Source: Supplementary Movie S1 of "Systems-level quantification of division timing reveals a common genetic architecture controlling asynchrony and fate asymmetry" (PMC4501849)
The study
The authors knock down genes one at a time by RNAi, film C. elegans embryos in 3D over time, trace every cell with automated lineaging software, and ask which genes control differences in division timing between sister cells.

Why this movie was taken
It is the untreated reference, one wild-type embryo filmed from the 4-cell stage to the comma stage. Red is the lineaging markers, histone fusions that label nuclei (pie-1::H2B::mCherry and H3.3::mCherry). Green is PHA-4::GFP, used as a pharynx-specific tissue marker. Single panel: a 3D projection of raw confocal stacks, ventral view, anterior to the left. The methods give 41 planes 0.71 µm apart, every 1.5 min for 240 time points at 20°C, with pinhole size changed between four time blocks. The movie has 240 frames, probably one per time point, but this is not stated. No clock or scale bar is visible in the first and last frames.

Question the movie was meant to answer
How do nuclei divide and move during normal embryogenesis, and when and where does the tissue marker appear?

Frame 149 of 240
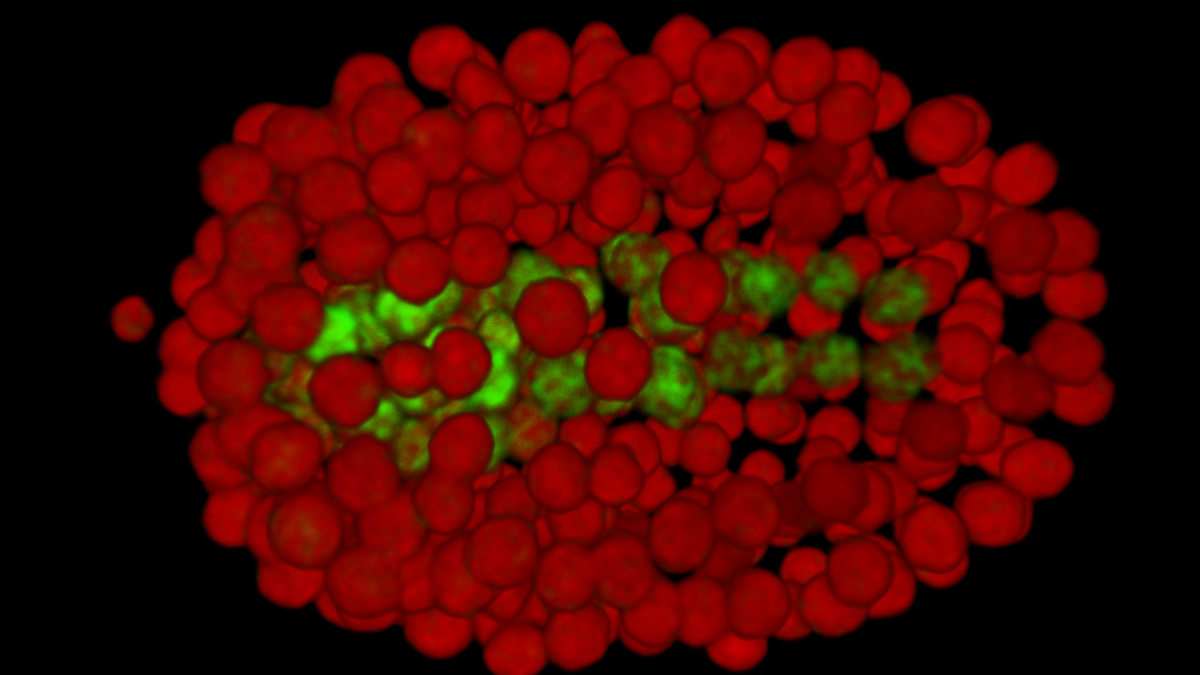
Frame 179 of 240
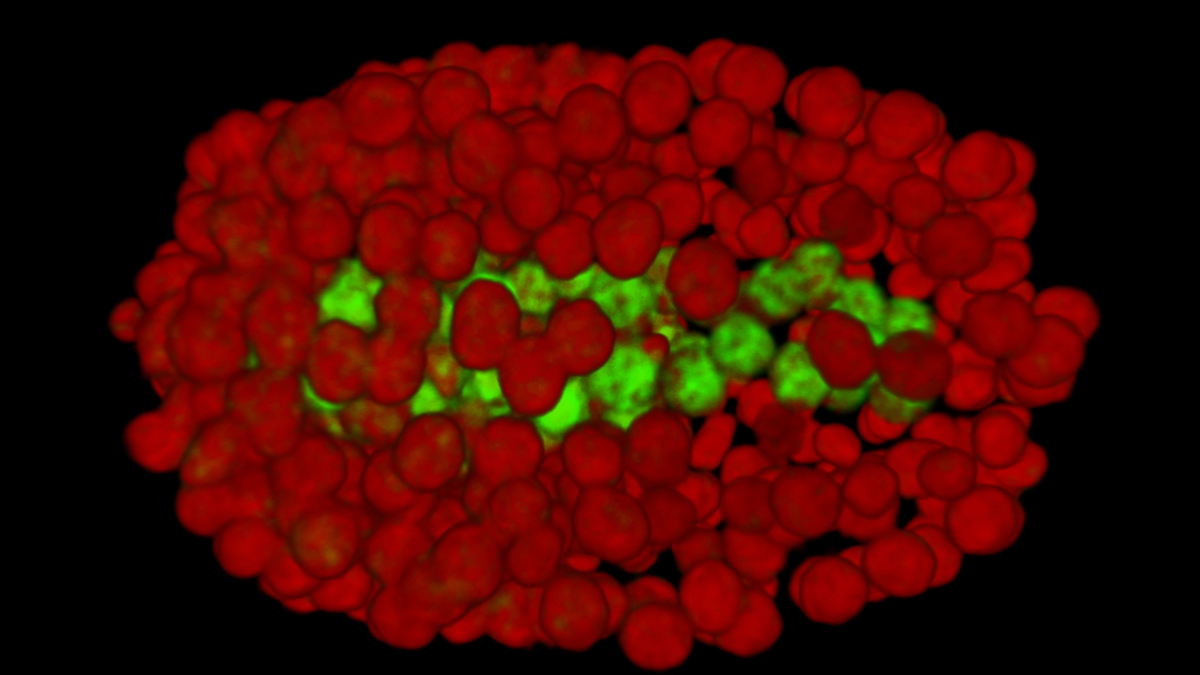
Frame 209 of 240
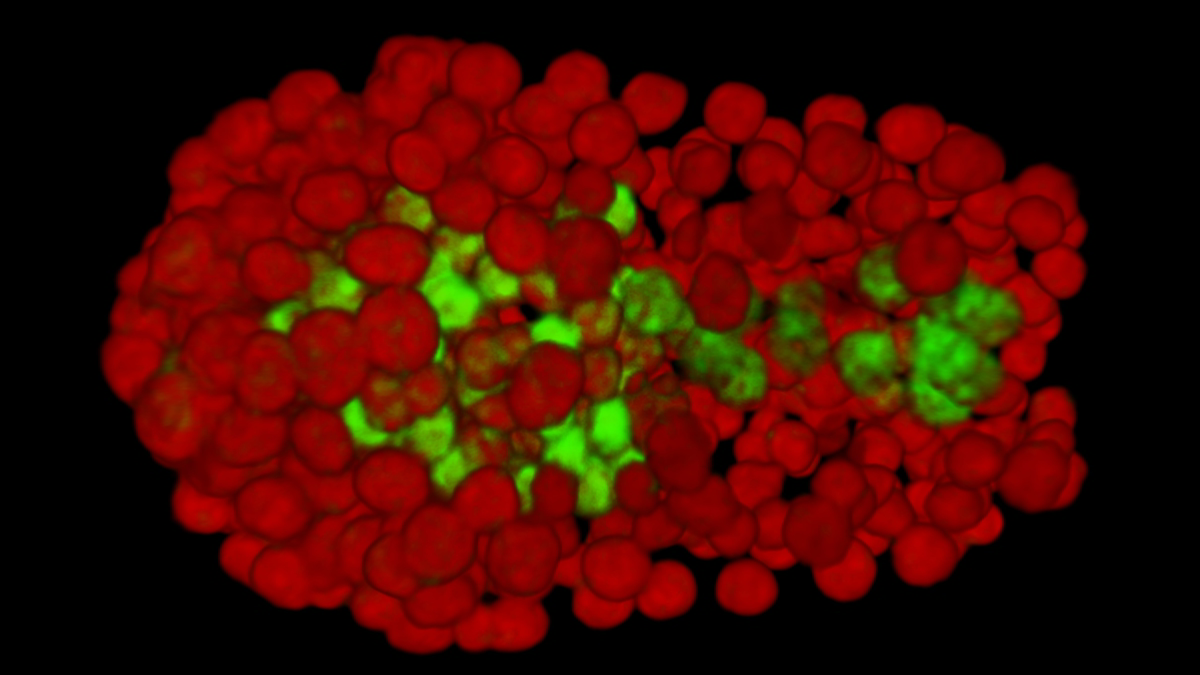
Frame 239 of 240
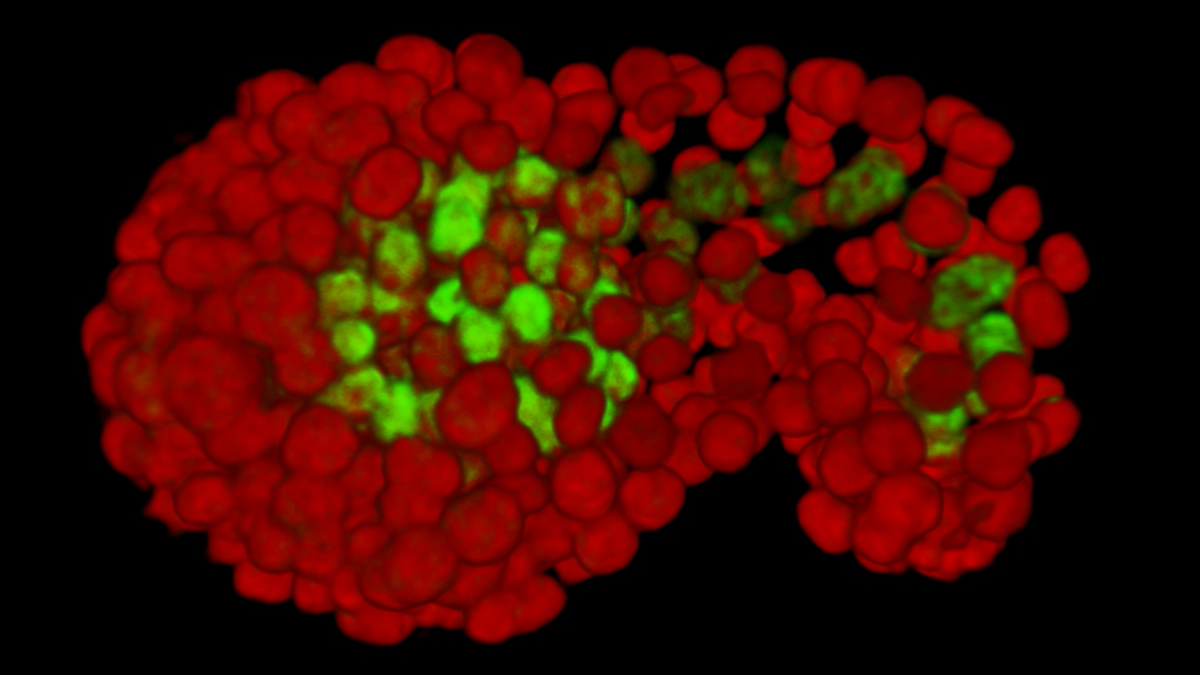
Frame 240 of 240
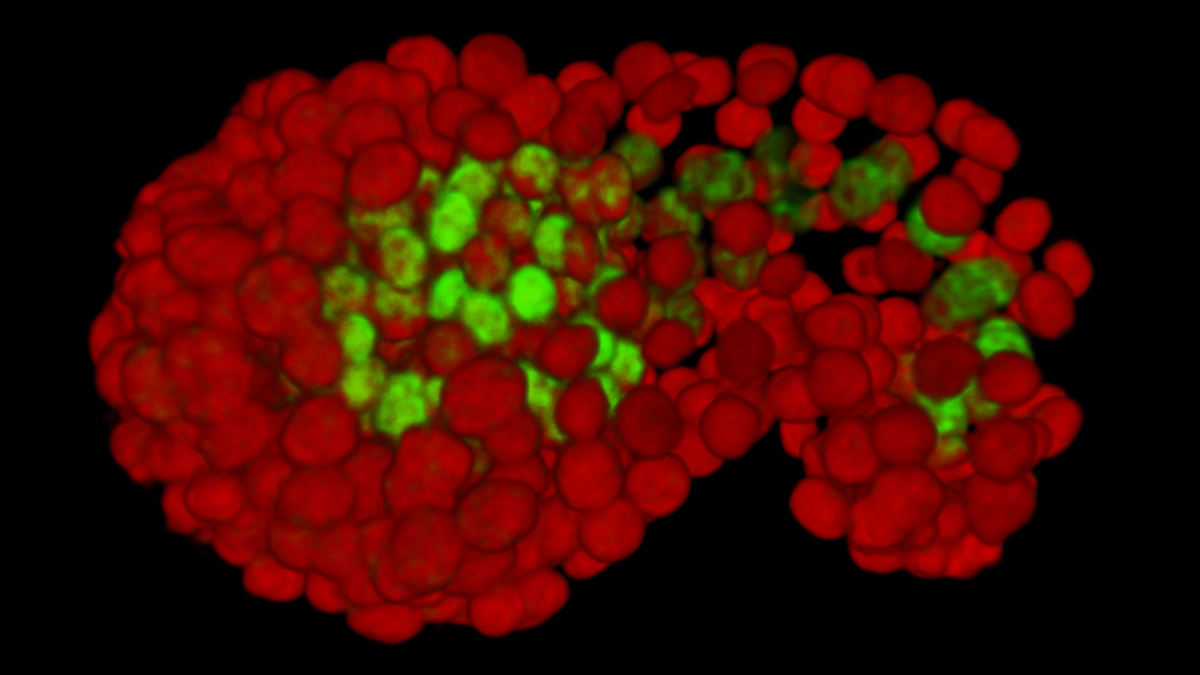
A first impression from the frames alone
Ventral cells line up on the midline repeatedly at different axial positions, and some pass each other to swap sides. Two nuclei lie together over the front of the gut at frame 158, three form a row near the pharynx-gut boundary at 172, two meet over the rear gut at 178-179 and separate to opposite flanks by about 192, and three line up over the front gut at 199 before dispersing by 206. The repeats suggest a local programme of meeting and passing that happens at several sites, not one closing front. Ventral cord precursors intercalate across the midline in other work, but a complete exchange of sides is a stronger claim than simple closure. Identity is unknown, and some of the line-ups may involve the same cells.

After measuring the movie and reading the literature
Skin-cell nuclei swap sides across the back
In this one worm embryo, six of eight tracked surface nuclei moved across the body midline in alternating directions, most likely the long-known interlocking and nuclear crossing of back-skin cells, in a movie whose "ventral" label is probably wrong.

No cell in this movie is named, only one embryo is shown, and depth, contact and membranes cannot be seen. What follows separates the measured crossings from their likely identity.

The first reader saw large unlabelled nuclei line up on the midline and some swap sides. The swapping is real in projection. Of eight tracked midline nuclei, four (A, B, G, K) go from one side to the other in a continuous track (viewed at zoom). Two more (E, H) do so only when two tracking runs are joined, and E starts close to the midline. The other two (C, D) do not show a clean crossing. Among 13 flank nuclei followed as a control, none crossed. From head to tail the six directions alternate without exception, though the nuclei were not chosen blind. Neighbours move in opposite directions at once, so roll is not the cause. Against the gut midline only A, B, G and K clearly change side.

Part of the observation needs trimming. The row at 156-160 relaxes to the same zigzag, and C, D and E also form the row at 168-172, so the episodes are not all independent.

The likely explanation is ordinary. Two rows of dorsal epidermal cells interdigitate into one, normally alternating (PMC5127194), and hyp7 precursor nuclei cross the dorsal midline (PMC13224763). The obstacle is the legend's "ventral view". Against it, an ABp daughter passes in front of MS early on; the lineage-coloured wild-type maps, Fig 3B and S3E, show ABa-derived and rear C-derived nuclei on the surface around the gut, as expected for dorsal epidermis; and Fig 6J has dorsal handedness. The depth cue was judged by eye in a few overlaps, and the late roll did not decide the view. The dorsal view is therefore an inference, though a strong one.

The source passages, figures and supplements opened do not plot these movements, and S2 and S3 cannot test repetition.

So the observation stands for six of eight nuclei, the ventral programme does not, and the behaviour is known. What is left is a probable mislabelling and an order of crossing (rear pair, then front, then middle) in one embryo. The named lineage positions, or the paper's NHR-25::GFP strain, would settle identity; a membrane marker would separate cell interdigitation from nuclear migration.

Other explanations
Ventral neuroblasts or cord precursors passing in rosettes (the first reader's view), about 8%. For: the legend says ventral. Against: few large nuclei over visible gut, alternating exchange, and the lineage colours of Fig 3B and S3E.

Embryonic ventral epidermis (P cells) meeting at the midline, about 2%. Against: it should meet and stay, and later. PMC13224763 has six P cells on each side at hatching.

Embryo roll, about 1%. Against: adjacent nuclei move opposite ways in the same frames, and 0 of 13 flank nuclei cross.

Projection or tracking identity error, about 1% for A, B, G and K, which were viewed in nearly every frame at zoom. Higher for E and H, which rest on joined tracks. Passing at different depths without contact is not excluded.

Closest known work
PMC5127194 (opened by passages), nearest: two rows of ten dorsal epidermal cells interdigitate into one row of twenty, normally alternating with contralateral neighbours. Same: alternation. Differs: there the cells are identified, here only nuclei in one embryo.

PMC13224763 (opened by passages): hyp7 precursor nuclei migrate across the dorsal midline by UNC-83/UNC-84 and kinesin-1. Same: nuclei change sides. Differs: a review, no order of crossing in the passages read.

PMC13072950 (opened by passages): review of dorsal intercalation, ventral enclosure and rosettes.

PMC10016700 (abstract only): ventral cleft closure and neuroblast rosettes, the nearest ventral rival.

PMC8814893 (abstract only): dorsal intercalation by 4D microscopy.

Left as new: only the order of crossing in one embryo, and the probable mislabelling of the view.

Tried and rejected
Correlation tracking slipped off nuclei as they passed over gut. Linking without a minimum spacing merged neighbours. With it, D still merged onto E after f186 and H slipped off its nucleus by f206 when seeded further back; those stretches are not used. Judging the view from the late roll was indecisive. S2/S3 gave no named epidermal tracks. A swap at f156-164 and crossings of C and D were dropped.

